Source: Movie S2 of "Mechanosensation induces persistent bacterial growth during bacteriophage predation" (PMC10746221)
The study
The authors trap Escherichia coli MG1655 cells between a cover glass and a PDMS layer, perfuse them with rich medium (LB) and then with LB containing lytic bacteriophage T7 at high titre, and follow growth and lysis by time-lapse microscopy. They ask how physical confinement relates to the outcome of phage exposure.

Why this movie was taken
It gives a low-magnification (10X) view along a perfusion chamber. The chambers are about 1,500 × 100 µm, with a height gradient (roughly 0.5 to 1.5, presumably µm) along the long axis, x (arrow); the text does not say which end of the image is taller. Medium flows parallel to the short axis, y. Cells express cytosolic GFP (shown white); phage are not visible. Cells grew for 5 min before phage perfusion, which then lasted about 3 h; the label "Bacteriophage Perfusion" refers to this treatment. Single panel, printed clock 0 to 178 min, 90 frames, so about 2 min per frame. Scale bar 100 µm.

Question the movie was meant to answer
What happens to trapped cells over time under phage perfusion, and does it depend on position along x?

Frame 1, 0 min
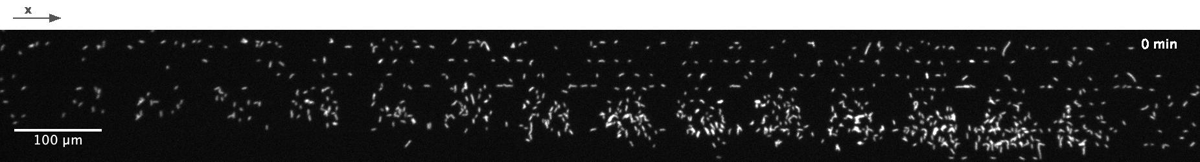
The system is a population of E. coli held between glass and a PDMS ceiling whose clearance, about the width of a cell, changes along x. LB flowing across the short axis feeds the cells, which in rich medium normally elongate and divide every 20 to 30 minutes. Cytosolic GFP stays inside only while the envelope is intact, so sudden loss of a cell's signal would be expected at lysis, although a cell washed away would also disappear.

T7 is known to bind lipopolysaccharide, inject its DNA, take over transcription and burst the host, often within about half an hour. The experiment asks whether squeezing a cell alters that sequence, for example by limiting phage access to its surface, slowing its metabolism or hindering envelope rupture.

At 0 min, before phage arrives, the cells are mostly separate short rods and small groups that retain GFP, with no evident lysis. They form regularly spaced clusters and thinner rows, a pattern probably set by loading and device structure rather than growth. Clusters are sparse at low x, densest well along x, then thin out at the far end. This uneven start matters, because later differences in cell number could reflect seeding as well as survival.

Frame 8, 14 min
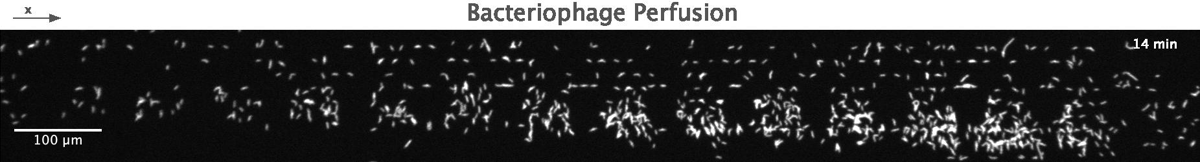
The trapped cells are still growing and intact roughly 10 minutes into phage perfusion. Single rods stay in place while lengthening, by roughly a fifth between 4 and 14 min as far as the blur allows, and clusters fill in. Total GFP rises by about 60% between 0 and 14 min, equivalent to doubling about every 20 minutes, and it rises almost equally at all x. Low-x cells are dimmer but grow as fast as the rest, so any confinement there has not visibly slowed their growth. GFP maturation or focus could contribute to the brightening.

About twenty cells along the upper edge, mostly in the low-to-middle part of x, disappear between 0 and 2 min, before the phage label comes on. Phage lysis cannot explain that, so these were probably loosely held cells carried off by flow. Most cells that remain are well anchored, which makes later losses easier to read as lysis, but the upper edge stays a place where washout is possible.

No wave of GFP loss follows phage arrival. This does not yet show protection: phage must reach and adsorb to each cell, and T7 then needs time, with a mean lysis time of about 15 minutes in E. coli BL21 growing in LB [PMC8365609]. Some cells may already be infected while still looking whole.

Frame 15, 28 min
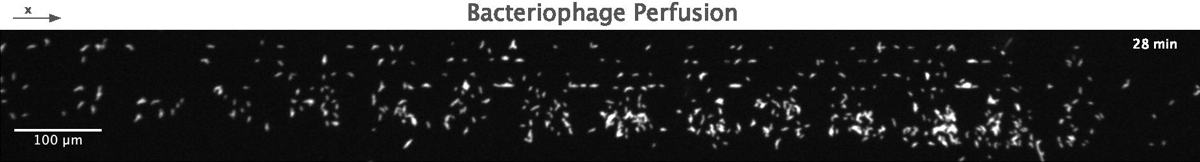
The population has now switched from growth to lysis. Cells vanish one by one from about 16 to 20 minutes, some 11 to 15 minutes into phage exposure, which fits T7's short latent period in fast-growing hosts. Neighbours stay in place while a rod blinks out, and some rods leave dim, small remnants, so envelope rupture with escape of GFP explains this better than flow carrying cells off. The remnants are probably residual GFP or debris.

Loss depends on position, but not as a simple gradient at first. The sparse cells at the far high-x end go first and fall from about twenty to six by 28 min, while a stretch between low and middle x also thins early, losing about a third of its cell-covered area by 24 min. The dense clusters lose little until then and drop sharply between 26 and 28 min. The lowest-x cells are lost least, and those that persist keep gaining GFP at about their earlier rate, so they are dim but not arrested.

High x is perhaps the taller, less confined side, where phage reach more cell surface. Because cells grew equally fast along x before lysis, a difference in metabolism is a weaker explanation. The staggered timing suggests asynchronous infection, but whether survivors are uninfected or merely delayed is still open.

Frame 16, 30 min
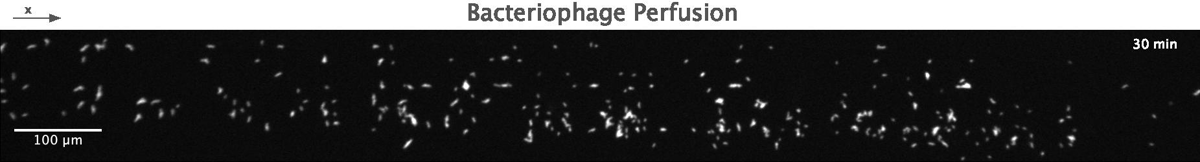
Lysis is now at its fastest so far and has spread from high x into the middle of the chamber. Within 2 minutes the dense clusters lose a large share of their cells, and the rows above them thin too, so that about half of all cell-covered area disappears. At high x, packed groups shrink to one or a few rods that keep their positions, among small dim spots that are probably residual GFP in lysed cells. Survivors staying put favours bursting over wholesale washout, although lysis of neighbours could free some cells into the flow.

Cells dying now were probably infected at least 10 minutes ago, since T7 needs about that long to make its lysis proteins. Some may belong to a second round, infected by phage released from the first bursts at 16 to 20 minutes; these frames cannot separate that from late first infections.

The loss is now clearly graded along x. Cell-covered area falls by about two thirds at high x, by about half in the middle and by about a quarter between low and middle x, while the lowest-x cells lose nothing overall. Since those cells had been growing like the others, their persistence points more to poorer phage access than to slower metabolism.

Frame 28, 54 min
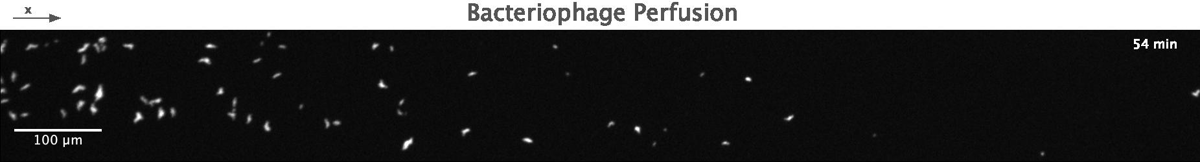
The lysis wave runs nearly to completion over middle and high x, then stalls, leaving a population of low-x survivors. Most of the loss comes by about 38 min. Clusters shrink to one or two cells, stragglers burst until about 50 min, and little is lost from 50 to 54 min. This decay suggests that the accessible hosts are being used up.

The initially densest region is now almost empty: of about 80 separate bodies there at 0 min one remains, against about 20 of 27 in the lowest eighth of the chamber. Seeding alone cannot explain the difference, although crowding may have amplified phage locally.

Low-x cells mostly hold their places after some 49 minutes of exposure, well beyond T7's usual latent period, so simple delay looks less likely. Tracked low-x bodies, and mid-chamber survivors whose neighbours lysed, have about doubled their GFP since 30 min, a pace close to that before lysis. T7 shuts off host RNA polymerase as it takes over the cell [PMC5569994], so this suggests they are not productively infected, though GFP maturation could contribute. Near-normal growth also argues against slowed metabolism as their protection. Tight confinement probably limits phage access or adsorption.

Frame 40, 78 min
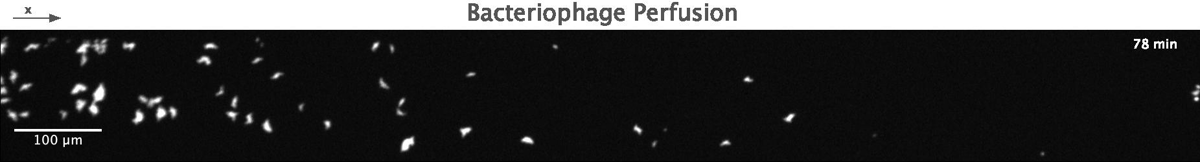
The low-x survivors are not just persisting but growing at close to their pre-lysis pace, about 70 minutes into phage exposure. Their GFP content doubles about every 20 to 25 minutes, and their bodies widen in place, many as wedges or irregular blobs rather than rods, though brightness may exaggerate their size. In other work, E. coli squeezed into slits thinner than a cell become wide, flattened and irregular yet still grow and divide [PMC4601790], which supports low x being the shallow end. Continued growth argues against cells infected but mechanically unable to lyse, since T7 shuts down host synthesis, and against slowed metabolism. Blocked adsorption or injection fits better.

Loss is now rare. Three mid-chamber cells disappear around 60 minutes. One low-to-middle cell loses most of its signal between 56 and 60 min and leaves a dim spot that lasts about ten minutes more, as expected if the envelope fails and trapped GFP drains slowly. Two cells along the upper edge vanish within 2 minutes and leave almost nothing, by 56 and 74 min, so they may have been carried off rather than lysed. Protection is therefore probably not absolute.

At the far high-x edge, one spot becomes a small group from about 66 minutes. This could be a resistant or sheltered cell dividing, but cells outside the view may contribute.

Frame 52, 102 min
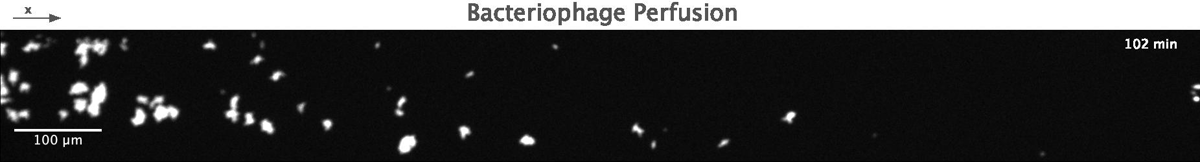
Two processes now run side by side: most low-x survivors keep growing, while isolated cells are still lost one at a time. The largest low-x bodies widen and brighten until neighbours touch, and a few mid-chamber survivors also thicken. Saturated GFP hides part of the change in the largest, but smaller bodies that are not saturated still double their GFP about every 20 minutes, about 95 minutes into exposure, which argues against arrested, late-stage infection.

Roughly half a dozen cells fail at low-to-middle and middle x. One mid-chamber cell drops to two dim spots by 82 min that hold until about 92 and then vanish. Nearer low x, another falls to faint remnants between 82 and 84 min. The latter suggests envelope failure, with a little GFP left in place.

A low-x body at the upper edge loses most of its signal between 80 and 84 min, but the two dim spots it leaves are alive: their GFP rises steadily to 102 min. This was a small group that lost its bright members while two others survived, so a sudden drop need not mean the whole body has died.

Most neighbours of failing cells keep growing, so any phage released nearby do not trigger a visible local wave. This fits rare, limited access to confined cells, though physiological resistance remains possible. The far high-x group expands little, so there is no resistant takeover.

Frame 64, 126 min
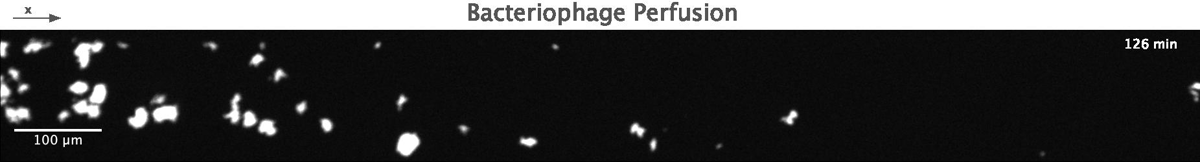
Growth and attrition continue together, but the low-x population as a whole stops expanding at about 118 min and losses now also reach mid-chamber survivors that had been enlarging. One mid-chamber body loses nearly half its GFP between 106 and 112 min, holds for about eight minutes, then falls again to a dim remnant. Another drops at 104 and again by 116. A third, large and bright until about 118, loses one side by 120 and is smaller by 126. These declines come in steps separated by plateaus, which fits members of a microcolony lysing one after another better than steady GFP seepage.

Partial losses support this: one lobe of a mid-chamber pair shrinks to a faint spot by 110 while its partner persists, and a low-x body loses its lower part after 118. Low x also loses a whole cell between 108 and 126, and one of two surviving members at the upper edge goes at 120. Some blobs I earlier read as single flattened cells are therefore probably small groups.

Other low-x bodies differ: some still thicken, while several of the largest have stopped enlarging, though saturation limits that reading. The largest mid-chamber body keeps expanding, so protection is strong but leaky, perhaps because growth exposes new surface to phage. At the far high-x edge, one bright member dims by 126, which could be loss or a shift in position.

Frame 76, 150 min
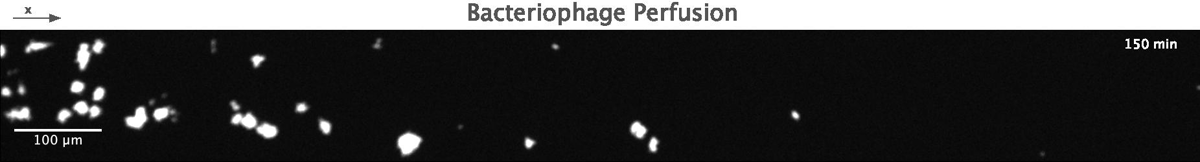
The balance among survivors has tipped from growth to net loss, now including the most protected low-x cells. Several large low-x bodies that had grown or held steady until the last look shrink while staying in place. One small group there dims further from about 134 min and leaves faint spots by 146, when its neighbour also abruptly loses part of its signal. Farther along, a broad body loses one side by 150, and several small low-to-middle survivors dwindle to remnants or vanish. A body toward the high side of middle x loses one part by 136 and another by 148.

The piecemeal shrinkage favours microcolonies lysing member by member, perhaps from exposed margins inward; slow GFP leakage or altered focus could add to it. Not every loss is lysis: the last survivor of an upper-edge group turns and shifts at 128, still bright, and is gone by 132, so flow probably carried it away. Confinement thus seems to delay infection rather than abolish it, possibly because growth loosens the cells' contact with the walls and lets phage in.

Loss is not uniform: the largest mid-chamber body holds its size until about 148 and only then starts to shrink, and a pair farther along x still thickens, its smaller member doubling its GFP over these 24 minutes. The far high-x group falls to one spot by 138, which vanishes abruptly by 148, further weakening the resistant-clone idea, though cells could have left view.

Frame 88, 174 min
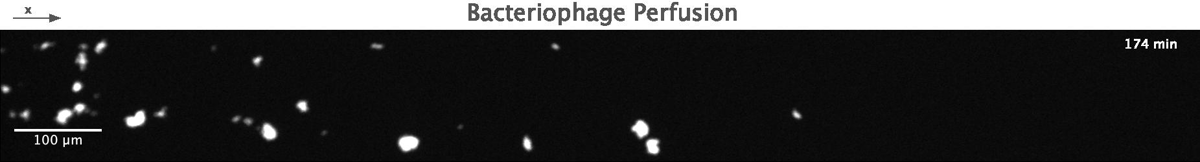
Late attrition is now strong among the low-x cells that were best protected early on, about 170 minutes into phage exposure; their summed outline nearly halves over this interval. An upper-edge group breaks apart between 154 and 158 min and keeps fading. A neighbouring tall body first loses one end, then dims as a whole by 174. Two compact bodies nearby fall to faint spots by about 166 to 170. Farther along, one body fragments at 154 and leaves almost nothing, while two members of a chain dwindle beside a bright partner. The largest mid-chamber body, which had held out until now, is notched at one side by 152 and loses about a third of its signal by 174, again in steps.

These stepwise losses fit successive lysis within microcolonies. Another low-x body shrinks evenly, without visibly losing a part. Slow GFP leakage from damaged, confined cells may therefore contribute, as in the companion high-magnification movie, where dimmed cells keep their outlines while fading over tens of minutes, and my margins-inward idea cannot be general.

General bleaching or starvation is unlikely, because one low-x group and the mid-chamber pair hold or thicken. High x was emptied long ago; among the bodies left at low and middle x, survival now varies between neighbours, perhaps reflecting local wall contact and chance phage entry. Confinement still looks like delay, not immunity.

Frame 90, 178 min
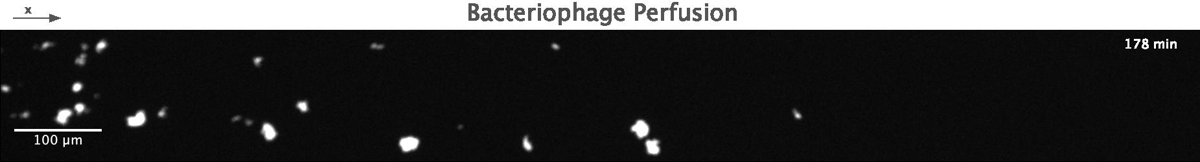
Slow, piecemeal loss continues to the end of the movie, after almost 3 h of phage. The tall low-x body dims throughout, then loses its lower part between 176 and 178 min, leaving a few faint lobes. This fits lysis of remaining microcolony members, perhaps on top of gradual GFP leakage. Two small low-x bodies fade in place, one faint remnant between low and middle x disappears, the largest mid-chamber body shrinks a little further and another thins at one end. Bright neighbours only tens of micrometres away hold their size, so phage access or cell susceptibility probably differs over short distances.

Position still matters: neighbours differ in fate, but every remaining bright body lies at low to middle x, while high x, once densely populated, is empty. Confinement, presumably tightest at low x, most simply explains this by limiting phage adsorption and so delaying infection. Slowed metabolism fits poorly, since these survivors grew at close to the pre-lysis pace for much of the movie. Phage are not visible, however, so resistance in some survivors cannot be excluded.

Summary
E. coli held under a ceiling about one cell high grow on perfused LB and retain cytosolic GFP while their envelopes are intact. T7 must reach a cell, adsorb, replicate and burst it. Until about 14 min GFP rose equally at all x, doubling about every 20 min. From 16 to 20 min, 11 to 15 min after phage arrived, cells blinked out in place, first at the far high-x end and in a stretch between low and middle x, then through the dense clusters, fastest at 28 to 30 min. By about 54 min high x was almost empty. Low-x cells and scattered mid-chamber cells persisted and doubled their GFP about every 20 to 25 min, enlarging into bright, irregular bodies. This argues against productive infection, because T7 shuts off host transcription [PMC5569994], and against slowed metabolism. Isolated losses continued; low-x expansion stopped at about 118 min, and from about 126 min loss outweighed growth as bodies shrank, often in steps. At 178 min the remaining bright bodies lay at low to middle x. Confinement, presumably tightest at low x, probably delays infection by limiting phage access.

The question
The movie answers this partly. Fate over time and its dependence on x are clear: at 0 min cells were densest toward high x; between 28 and 30 min cell-covered area fell by two thirds there but not at the lowest x; by 54 min about one of 80 bodies remained in the densest stretch against 20 of 27 at lowest x. Seeding alone cannot produce that reversal. The frames at 150 and 178 min show that protection is incomplete, since low-x bodies are also lost late. The cause remains open. Which end is shallower is inferred from cell shape, phage are invisible, and this is one chamber without a phage-free control. GFP loss indicates lysis only indirectly. Remnants and stationary neighbours support it in most places, but along the upper edge cells vanished before phage arrived, and one survivor shifted before disappearing at about 132 min, so some losses are probably washout.

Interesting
1. Late loss does not simply follow x. Many low-x bodies shrank after about 126 min while a mid-chamber pair thickened to the end. Local wall contact, or resistance in a few selected cells, could explain this. The pattern is fairly certain, the cause is not. Recover and sequence survivors, rechallenge them with T7, and map chamber height.

2. Late disappearance is often stepwise, with plateaus between drops, and one low-x body that fell sharply at 80 to 84 min left two members that then grew for about half an hour. Successive lysis within microcolonies fits this. A few bodies dim more evenly, which could be slow GFP leakage: dimmed cells in the companion high-magnification movie fade over tens of minutes. Confidence is moderate, because 10X cannot resolve members. High magnification with a membrane dye and propidium iodide would separate them.

3. Survivors grew at close to the pre-lysis pace for an hour or more before some were lost, so growth may expose fresh surface or loosen wall contact. This is speculative, since phage exposure time alone could suffice. Fluorescent T7 would show adsorption, and slowing growth or starting phage later would separate growth from exposure time.

